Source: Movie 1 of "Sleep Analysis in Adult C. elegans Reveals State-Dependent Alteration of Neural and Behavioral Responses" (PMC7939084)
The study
The authors film young adult Caenorhabditis elegans hermaphrodites in microfluidic devices over many hours, score each animal automatically as asleep or awake, and study behaviour and neural activity in the two states.

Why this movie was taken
It illustrates the population sleep tracking. Wild-type worms crawl in a device with four arenas, labelled Arena 1 to 4, each 16 × 15 mm, housing about 25 animals and filled with an array of 200-µm-diameter microposts. Images are greyscale, without fluorescence. A blue circle marks an animal the software scores as asleep (onset after 20 s of continuous pausing, end after 5 s of non-pausing); uncircled worms are not scored as asleep. The original recording was 1 frame per second for 12 h. The movie joins three separate portions, early (about 1.5 h), middle (about 5.5 h) and late (about 11 h), played at 100×; the clock at top left gives h:min:s. No scale bar is visible in the frames supplied. The buffer and flow used for this particular movie are not stated.

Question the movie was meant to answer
Which animals are scored as asleep, how do they behave while circled, and does the number circled differ between portions of the recording?

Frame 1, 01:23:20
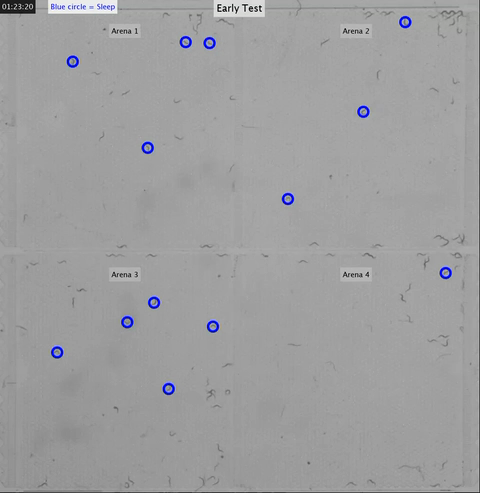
Young adult worms, about 25 per arena, are mostly awake about 1.4 h into the recording, with a minority already asleep: 13 animals are circled, four in Arena 1, three in Arena 2, five in Arena 3 and one in Arena 4, or roughly 13% if all are present. Each worm crawls by passing alternating dorsal and ventral contractions of its body-wall muscle from one end to the other, driven by motor neurons under command of a 302-neuron nervous system; the microposts give its body something to push against. Many uncircled animals hold the sinuous posture of this gait, and many lie along walls and corners, probably because crawlers follow boundaries. Circled animals sit mainly in the open interior and look short and curved, although the circles hide part of the outline.

In other work, C. elegans sleep is a reversible, brain-wide quiescence promoted by neurons such as RIS and ALA, and hunger or stress can alter it. Here, sleep is inferred from at least 20 s of pausing, so a still image cannot confirm immobility, and an uncircled worm may be briefly paused. The recording will test whether circled worms stay still and then resume crawling, and whether the sleeping fraction changes over the hours.

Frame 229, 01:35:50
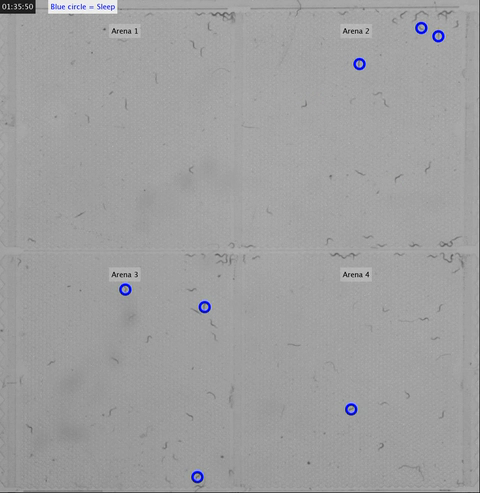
Individual worms pass in and out of sleep over minutes while the population remains mostly awake, and sleep thins a little: the scored count sits near 12 for the first three minutes, touches 14 at 01:26:30, dips to 6 by 01:30:20, returns to 12 at 01:31:00 and 01:33:50, and ends at 7. The 01:31 rise comes mainly from brief pauses in Arenas 1 and 3 and is gone within half a minute. In Arena 3, one animal stays circled in place from 01:23:20 to 01:30:40; another site to its upper right holds its mark without a break from 01:27:50 to the end. An Arena 1 sleeper lasts about 4 min before losing its mark; that arena empties, gains up to three sleepers, and ends with none. Uncircled worms meanwhile reposition throughout the arenas.

Staggered onsets and endings suggest that each nervous system switches state on its own, rather than responding to a shared cue. In other work, RIS activation suppresses locomotor circuits; neural activity is not visible here.

A few uncircled worm-like marks never move, notably in Arena 4, so they are probably debris or dead animals, not awake crawlers.

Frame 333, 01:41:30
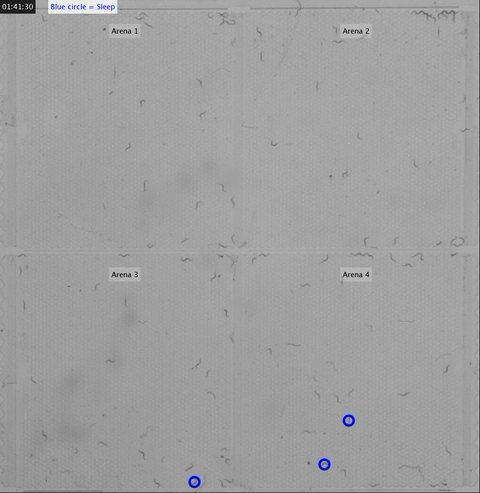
Sleep becomes scarcer as individual bouts end faster than new ones begin: the scored count rises briefly from 7 to 8, falls to 2 by 01:40:50, and ends at 3, about 3% of animals if all are present. Arena 2 peaks at five sleepers and ends with none, Arena 4 goes from one to two, and Arena 1 stays unmarked, so the endings still look staggered. With so few sleepers, this may be a chance lull.

Stillness varies among sleepers. One Arena 4 worm holds its place from 01:38:00 to the end, and an Arena 3 worm stays nearly fixed until 01:40:20, then loses its mark. Another Arena 4 worm, marked without a break from 01:36:10, shifts by somewhat less than a body length. Waking and re-qualifying would leave it unmarked for at least 20 s, so it is creeping within one scored bout: its locomotor drive is reduced, not abolished. In Arena 2, a mark disappears and returns at the same spot more than once; an uncircled worm stays nearby meanwhile, so one animal may have roused and gone back to sleep.

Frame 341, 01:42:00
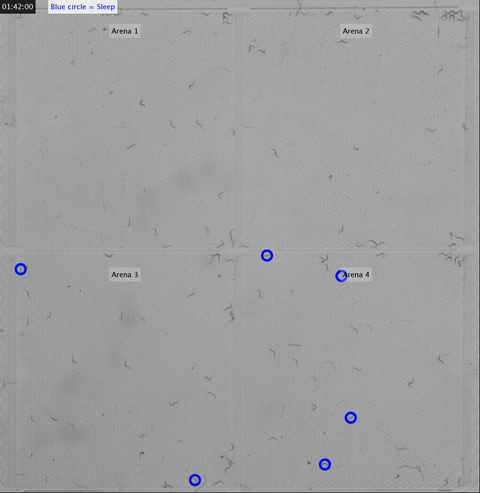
Sleep recovers within half a minute as new animals enter quiescence and no current bout visibly ends. The scored count rises from 3 to 5 by 01:41:40 and to 6 by 01:42:00, with two onsets in Arena 4 and then one in Arena 3. This quick rebound fits the earlier dip being a chance lull. Worm-like outlines already lay at or beside the new sites at 01:41:30, as expected for animals that must pause before being scored. One new sleeper lies against Arena 4's upper wall, so sleep is not confined to the open interior.

One established Arena 4 sleeper turns its visible midbody and shifts roughly a quarter of a body length between 01:41:40 and 01:42:00, yet stays circled. Waking and re-qualifying would take about 25 s, so this is probably a brief movement within one bout, with locomotor drive reduced but not abolished. Meanwhile, many uncircled worms travel body lengths.

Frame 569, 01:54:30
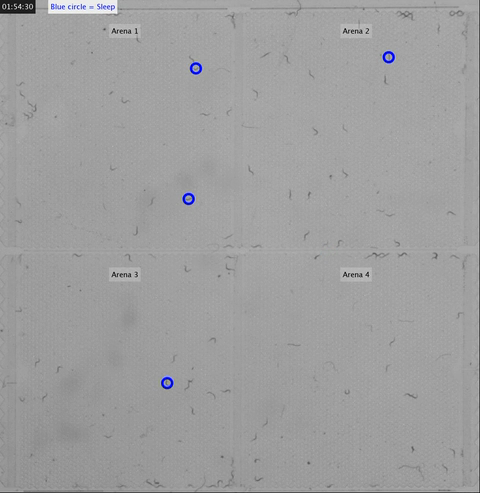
Sleep keeps turning over one animal at a time: about every 2 min, the scored count goes 6, 6, 8, 8, 6, 5, 4. Arena 4 holds three to five sleepers until about 01:50, then falls to none, whereas Arena 1 goes from none to two. These opposing changes fit independent state switches better than a shared cue.

Some bouts are long. One lower Arena 4 worm is marked at nearly the same place until 01:49:10, about 11 min after its onset, and an Arena 2 worm holds its site from 01:48:50 to the end. By then, the former lower Arena 4 sites are empty, so those worms have moved off. Their quiescence was therefore reversible, and they were neither dead nor debris.

Between 01:44 and 01:46, the other long-standing lower Arena 4 sleeper shifts by almost a body length while its mark never lapses, in a bout lasting until 01:49:50, nearly 14 min in all. Scored sleep thus permits slow creeping, probably brief weak muscle activity that does not add up to waking. An Arena 3 site marked from 01:45:20 to 01:50:10 is marked again at 01:54:30, possibly by the same animal.

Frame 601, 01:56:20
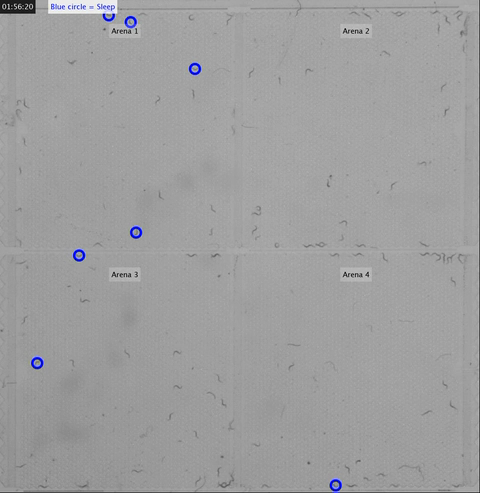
Sleep rebounds by turnover: new bouts begin in three arenas, then older ones end. The scored count goes 4, 4, 7, 8, 7, 6, 7, finishing near 7% of animals if all are present, within the earlier range. Arena 1 ends with four sleepers and Arena 2 with none.

Several animals show the approach to sleep. A lower Arena 1 worm bends more tightly between 01:54:30 and 01:54:40, then is scored asleep at nearly the same spot by 01:55:10. Worm-like outlines also precede two Arena 3 onsets, one against the upper wall. These animals probably stop first and are scored once their pause lasts 20 s.

Waking can look gradual. A longer-standing Arena 1 sleeper shifts by about a body length between 01:54:30 and 01:55:20 without losing its mark, then is unmarked by 01:55:40. An Arena 3 sleeper moves about half a body length and is unmarked by 01:56:00. Locomotor drive may return in small steps too brief to count as waking. The long Arena 2 bout also ends, with little displacement beforehand.

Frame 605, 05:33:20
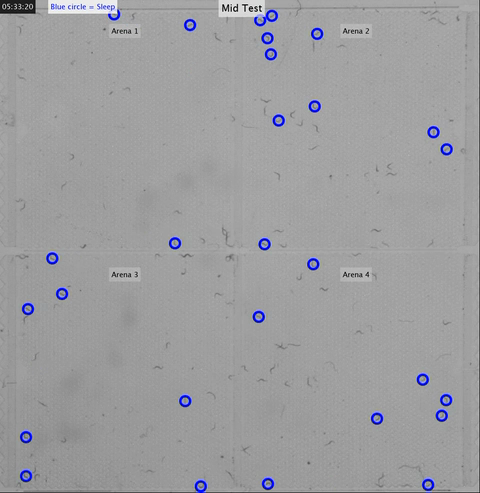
After a gap of more than 3.5 h between portions, sleep is far more common: 28 animals are scored asleep, about 28% if all are present, against 7 in the previous view and at most 13 in the early views. Arena 2 goes from none to ten, Arena 3 from two to seven and Arena 4 from one to eight, while Arena 1 has three, down from four. Sleepers lie both along walls and in the interior, and many uncircled worms still hold crawling bends, so quiescence is not universal.

A rise in three arenas suggests a slow change in state, perhaps fasting, fatigue or long confinement shifting neuromodulation toward sleep. In other work, food deprivation and insulin signalling alter worm quiescence, but the cause is not visible here, and one time point cannot separate more onsets from longer bouts.

Several faint uncircled curves, in Arenas 1, 3 and 4, keep the same place and shape across the gap, supporting the earlier reading of debris or dead animals.

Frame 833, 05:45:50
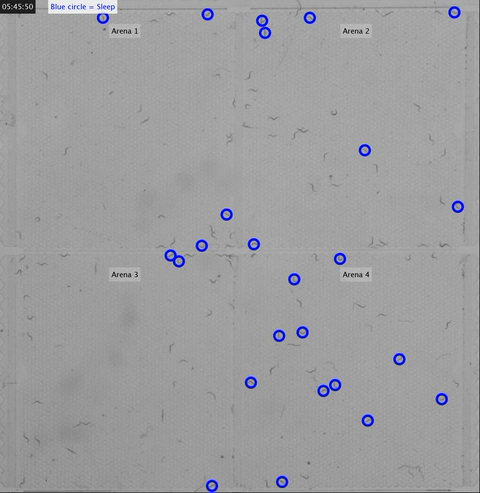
The population now holds a high level of sleep while individual animals keep switching: the scored count moves between 20 and 31 and ends at 25, near a quarter of the animals. This supports a lasting shift from the early portion rather than a chance peak. Arena 3 falls from seven sleepers to three while Arena 4 rises from eight to eleven, so switching still looks largely independent, although four of Arena 4's eleven marks vanish together between 05:38:00 and 05:38:10.

Longer bouts contribute, but are often punctuated. No mark lasts the whole 12.5 min. Two long-held Arena 4 sites lapse briefly, one for about 20 s near 05:38:10 and one for about a minute near 05:34 and again near 05:40, and each is then re-marked within a body length. These are probably the same animals stirring and returning to quiescence, so sleep pressure seems to outlast short arousals. More frequent onsets could also add to the total.

Two neighbouring Arena 4 sleepers, marked for several minutes, lose their marks about 40 s apart, with bent, uncircled bodies still at their sites by 05:43:40. Contact with a crawler could have roused them, though none is clearly seen; one site is marked again by 05:44:20, perhaps the same animal returning to sleep.

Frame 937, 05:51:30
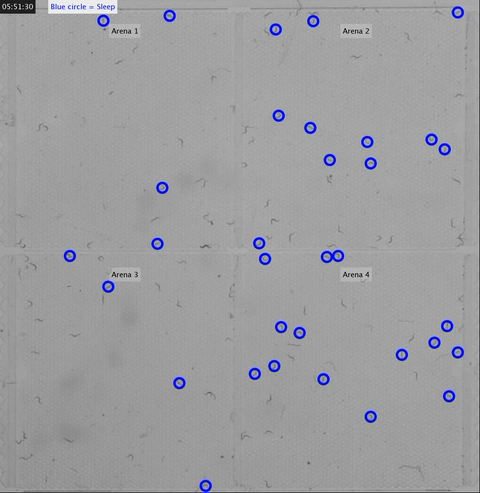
Sleep becomes more common across the population, as new bouts now outnumber endings: the scored count goes 25, 25, 19, 28, 27, 32, 33, the highest sampled so far and about a third of animals if all are present. The dip to 19 at 05:47:50 and the nine-animal net rebound within 40 s touch most arenas; the device does not shift and nothing else marks a shared disturbance, so chance turnover is enough to explain it.

Long bouts help the total accumulate. Eight of the 25 starting marks, five of them in Arena 4, hold without a break for the whole 5.7 min, while new sleepers join them. One Arena 2 site near the upper wall instead loses and regains its mark repeatedly, probably one animal rousing briefly and settling again.

Arenas 2 and 4 hold 25 of the 33 sleepers, against eight in Arenas 1 and 3. This tempers the earlier emphasis on independence: animals may switch individually, yet arena conditions such as local flow or crowding could bias the odds. Neither is measured here.

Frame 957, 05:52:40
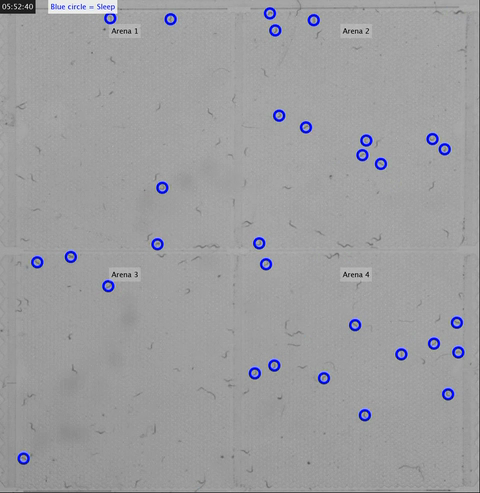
Sleeping neighbours come into contact and lose their marks while the population stays at a high level of sleep: the scored count climbs from 33 to 35 by 05:52:00, drops to 30 within 10 s, then ends at 30.

Four of those losses fall in Arena 4. Two neighbours against its upper wall lose their marks together just as their bodies meet end to end; over the next 30 s both stay in place and one keeps its bent posture, so this looks less like waking than like touching bodies that the scoring cannot separate. Later, an awake worm crawls close past an interior pair. One sleeper edges toward the other, and both are unmarked by 05:52:40 with their bodies in contact. The passing worm could have stimulated touch neurons and stirred them, but loss of the marks through contact is equally possible, so socially coupled waking is not shown.

Some arousals are brief. An Arena 4 worm near the right wall is unmarked at 05:52:10, shows an uncircled body at its site, and is marked there again by 05:52:40. An awake worm was close beside it beforehand. Such rapid return suggests that sleep drive persists through arousal. Most other sleepers barely shift, so any disturbance was not arena-wide.

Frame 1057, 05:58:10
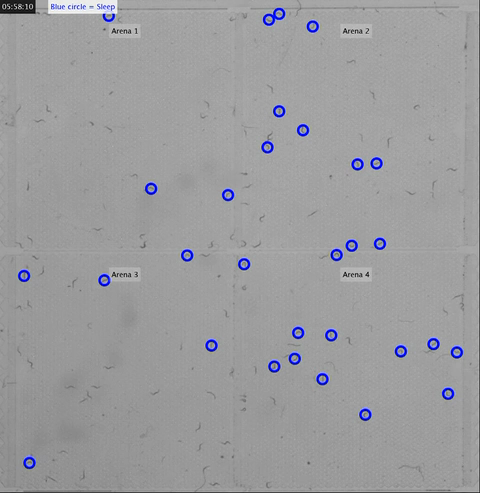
The population holds its high level of sleep through steady replacement: about once a minute, the scored count goes 30, 25, 26, 30, 26, 27, 30. Arenas 2 and 4 again supply most sleepers, 22 of 30 at the end, and seven Arena 4 marks last the whole interval without a break, so long bouts help sustain the total.

In central Arena 2, one sleeper edges almost a body length toward another until their marks overlap by 05:55:40. By 05:56:00 both are unmarked and their bodies lie in contact, almost unchanged over the next 10 s, before one changes posture by 05:56:20 and separates; a mark is back at that spot by 05:56:40. The loss may therefore begin as an inability to score two touching bodies, followed by a real but brief movement of at least one worm. Two sleepers near Arena 2's upper wall draw close yet stay marked throughout, so proximity alone need not wake a worm.

Along Arena 2's lower wall, where crawlers had gathered, two animals are asleep by 05:55:30, so crowding does not prevent sleep onset.

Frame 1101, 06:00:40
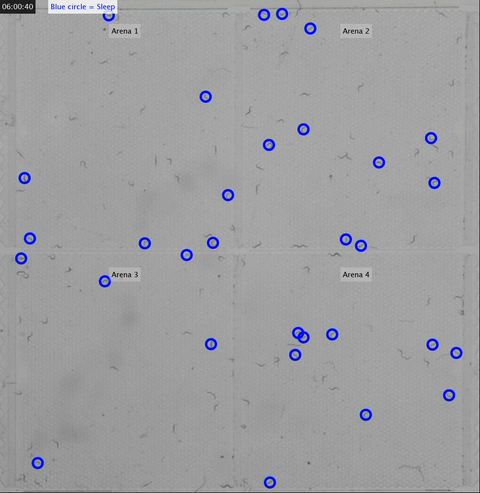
Many sleepers rouse only briefly and then resume sleep, so quiescence rebounds without lasting waking. The scored count goes 30, 33, 35, 33, 29, 30, 31. All four marks lost between 05:59:30 and 05:59:40, across Arenas 2, 3 and 4, return at or near the same sites by 06:00:00, about as fast as the 20 s pause rule allows. In central Arena 4, the bent body at one such site lies against another worm, which has moved off when the mark returns, so a passing neighbour may have stirred the sleeper or hidden it from scoring. These are probably the same animals, with sleep drive persisting through brief arousal. Chance can explain the coincidence, and other sleepers stay marked.

Beside Arena 2's lower wall, a crawler moves up to a sleeper by 05:59:40. By 06:00:00 the crawler has stopped nearby and is itself scored asleep, while the former sleeper is unmarked next to another bent, uncircled body; by 06:00:10 both neighbours are marked. The sleeper's lapse therefore lasted only seconds, and closeness did not keep either worm awake.

Arena 1 rises from three sleepers to seven as Arena 4 falls from twelve to nine, weakening the idea of a stable arena bias. Five Arena 4 marks last throughout without a break.

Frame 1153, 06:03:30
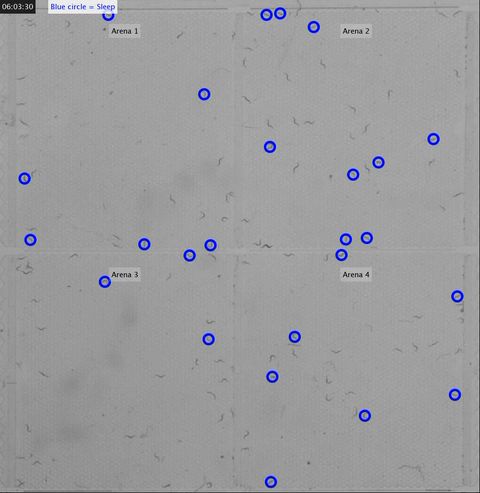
Sleep first builds and then gives way to a burst of arousal: the scored count runs 31, 28, 28, 29, 33, 31, 25. Between 06:03:00 and 06:03:30, seven worms lose their marks across Arenas 1, 3 and 4, and only one gains one. Bent, uncircled bodies lie at several of these sites, so those animals have probably begun moving without yet leaving. A weak shared disturbance could explain this, but chance could too, and most sleepers stay marked.

Neighbours differ in how easily they wake. The overlapping central Arena 4 pair becomes one mark by 06:01:00, with an uncircled body beside the remaining sleeper, which keeps its mark to the end. Sleep depth probably gates how touch signals reach locomotor circuits.

In Arena 1's lower corner, a sleeper is unmarked at 06:01:30, with two bodies close together there; the site is marked again by 06:02:10. Arena 2's upper-wall pair also loses and then regains both marks, further support for persistent sleep drive after brief arousal.

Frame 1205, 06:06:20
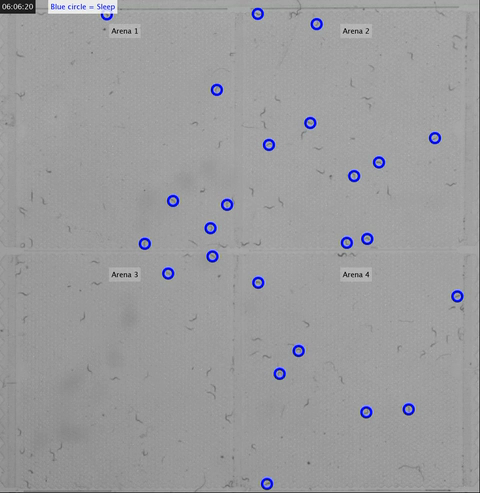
Sleep settles near a quarter of the population as bouts end and begin at similar rates: the scored count goes 25, 28, 23, 24, 23, 24, 24. This matches the level at 05:45, so the climb to 35 now looks more like a fluctuation than progressively rising sleep pressure.

Ten of the 25 starting marks, six in Arena 2, last unbroken, so long bouts hold up the total while shorter ones turn over. Arena 4 instead halves from eight sleepers to four between 06:03:50 and 06:04:10. One of the marks lost there had held since 05:38:20, a bout of about 25 min, and an Arena 4 upper-wall sleeper loses its mark too. In central Arena 4, both established sleepers are also unmarked by 06:04:10; one changes posture and moves off while the other stays bent near its site. One mark reappears nearby by 06:05:30 and another by 06:06:20, possibly the same worms returning to sleep.

In upper-middle Arena 2, one of two close sleepers is unmarked by 06:06:20, a bent body at its site, while its neighbour stays asleep. That again suggests arousal thresholds differ between animals.

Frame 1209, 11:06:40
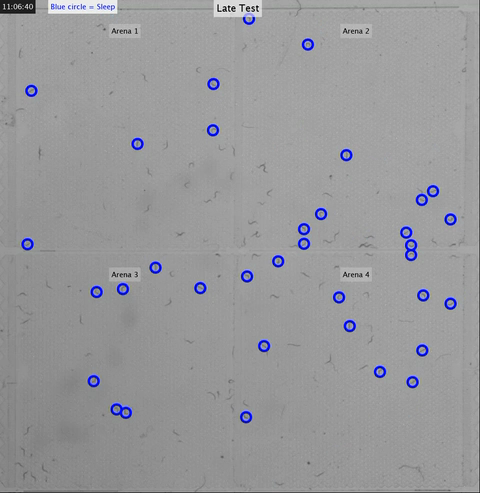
Sleep is abundant again 5 h later: 35 animals are scored asleep, about 35% if all are present, against 24 in the previous view. This matches the highest sampled mid-recording count rather than exceeding it, so one late sample supports a sustained shift from the early portion but not a continuing rise. Prolonged confinement, fasting or fatigue could keep neuromodulation tilted toward quiescence, though none is measured here.

Most sites occupied by sleepers at 06:06:20 are now empty, so those animals had probably moved on, as expected if sleep remained reversible during the unseen hours. Arena 3 rises from two sleepers to seven and Arena 4 from seven to twelve; Arenas 2 and 4 again hold most, 23 of 35, which revives the possibility of an arena influence.

In Arena 2, both sleepers and bent, uncircled worms concentrate in the lower half. Worms probably gather there before sleeping, perhaps following a wall or local flow, and crowding evidently does not prevent quiescence.

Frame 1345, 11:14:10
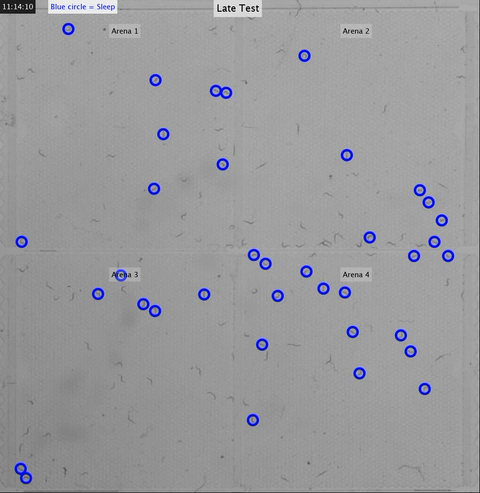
The population now sleeps more than at any earlier point: the scored count climbs from 35 to 44 at 11:09:50, falls back to 34 by 11:11:10, and ends at 37, around 44% of animals at the peak if all are present. My previous note found no sign of a further rise; the peak clearly passes the mid-recording maximum of 35, but only a little over half of this stretch lies above it. Hunger, fatigue or confinement could still be pushing neuromodulation toward sleep, though none is measured here.

Long bouts form the base. Seven marks, four in Arena 4 and two in Arena 2, last the whole 7.5 min, while shorter bouts turn over in all four arenas. A lower Arena 4 site loses its mark by 11:11:50, and a mark appears about a body length away by 11:13:00, possibly the same animal after a brief arousal.

Close sleepers coexist: two near Arena 4's upper wall stay marked from 11:08:00 onward, and an Arena 1 pair edges closer without waking at any sample. Proximity therefore often fails to rouse them. Uncircled, bent worms still line Arena 2's lower wall, so many animals remain outside scored sleep.

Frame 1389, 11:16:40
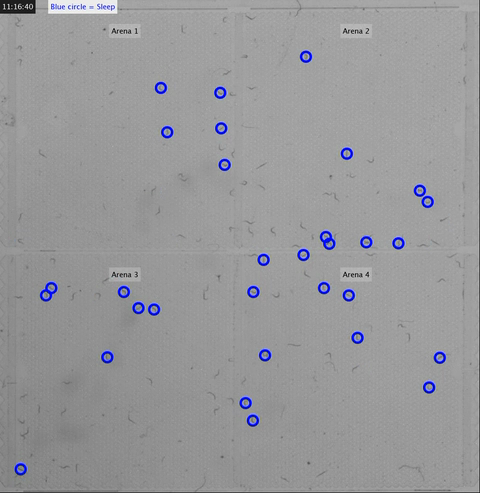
Sleep gives way to a modest wave of arousal, as bouts end faster than new ones begin: the scored count goes 37, 37, 39, 39, 36, 34, 31. The late level now dips into the middle portion's range, so any further rise is smaller than my last note implied. Losses fall mainly in Arenas 1 and 4. Bent, uncircled bodies lie at or beside several former Arena 4 sleep sites, so these worms have probably resumed movement without travelling far.

In Arena 1's upper pair, one worm shifts nearly a body length by 11:15:30 and loses its mark by 11:15:40, while its neighbour stays asleep, again suggesting individual arousal thresholds.

Crowding does not block sleep onset. Where several worms had clustered at Arena 2's lower wall, one is scored asleep by 11:16:10 and a second, almost touching it, by 11:16:40. A close Arena 3 pair likewise stays marked from 11:15:30 onward, so contact with a quiet neighbour probably provides too little stimulation to wake a worm.

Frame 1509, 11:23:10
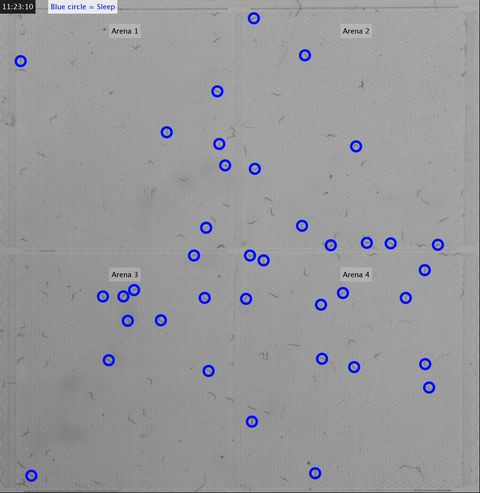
Sleep rebounds as new bouts outnumber endings, so the arousal wave in my last note was temporary: the scored count falls a little further, to 28 at 11:17:50, then reaches 38 by 11:19:50 and ends at 38. Most of the recovery comes between 11:18:50 and 11:19:50, with net gains in Arenas 1, 2 and 4; Arena 3 rises later, from six to ten. Clustered onsets may be chance, while a high sleep drive probably persists underneath.

Ten animals, half of them in Arena 4, remain marked without a break, anchoring the total. In upper Arena 4, one such sleeper creeps about a body length over 6.5 min, whereas its neighbour shifts mainly in one step. Because waking would have interrupted the mark, these are small self-generated movements within sleep rather than common passive drift. Many uncircled worms are also sluggish, shifting only a fraction of a body length in 10 s, so low locomotor drive extends beyond the animals scored asleep.

In Arena 2, a long-standing close pair loses one mark after 11:21:10 and the other after 11:22:30, with a bent, uncircled body left nearby. With more than a minute between them, independent waking fits at least as well as one worm rousing the other.

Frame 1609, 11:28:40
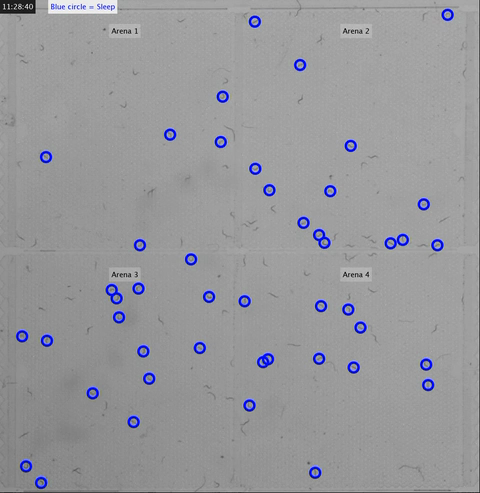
The population reaches its highest sleep level yet, so a further late rise again looks credible despite my doubts at 11:16:40: the scored count goes 38, 36, 40, 40, 43, 39, 46, near 46% of animals if all are present. New bouts outnumber endings mainly in Arena 3, which climbs from 10 to 15, and Arena 2, from 9 to 14. Nineteen of the 38 starting marks last unbroken for 5.5 min, against 8 of 25 and 13 of 30 over comparable mid-recording stretches, so sleep is at most slightly more persistent than then, and new onsets carry most of the rise. Hunger, fatigue or confinement could underlie this.

Close neighbours often remain quiescent. Two Arena 3 sleepers draw together until their marks touch, yet neither mark is interrupted, while touching pairs also form in Arena 4 and at Arena 2's lower wall. Contact probably arouses weakly when sleep drive is high. Arousal persists, however: an Arena 4 upper-wall pair loses its marks about 40 s apart by 11:27:50, and one of two Arena 2 neighbours loses its mark by 11:28:40 while the other sleeps on.

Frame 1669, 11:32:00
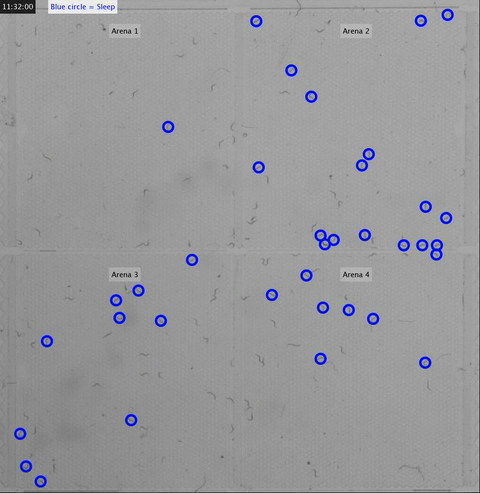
Sleep recedes from its peak because bouts end in three arenas while it keeps consolidating in Arena 2: the scored count goes 46, 44, 44, 45, 41, 37, 36. Most of the fall comes between 11:30:40 and 11:31:10, in Arenas 3 and 4, with uncircled bodies near several former Arena 3 sites. The 46 was therefore a brief maximum, though 36 is still far above the early 2 to 14.

Arena 1 drops from five sleepers to one as Arena 2 climbs to 17, so local conditions or chance may shape the odds. At Arena 2's lower wall, a third worm falls asleep beside a close pair whose marks persist. Another Arena 2 sleeper creeps over a body length while its mark never lapses, so it retains weak locomotor drive within a scored bout.

In Arena 4, the touching central pair loses both marks at once by 11:28:50, yet the two bodies lie side by side and hardly change over the following half minute. A single mark then appears between them and lasts until 11:30:00, after which the bodies bend across each other. Both worms were therefore probably still quiescent when unmarked: contact made them hard to score separately, and visible movement came more than a minute later.

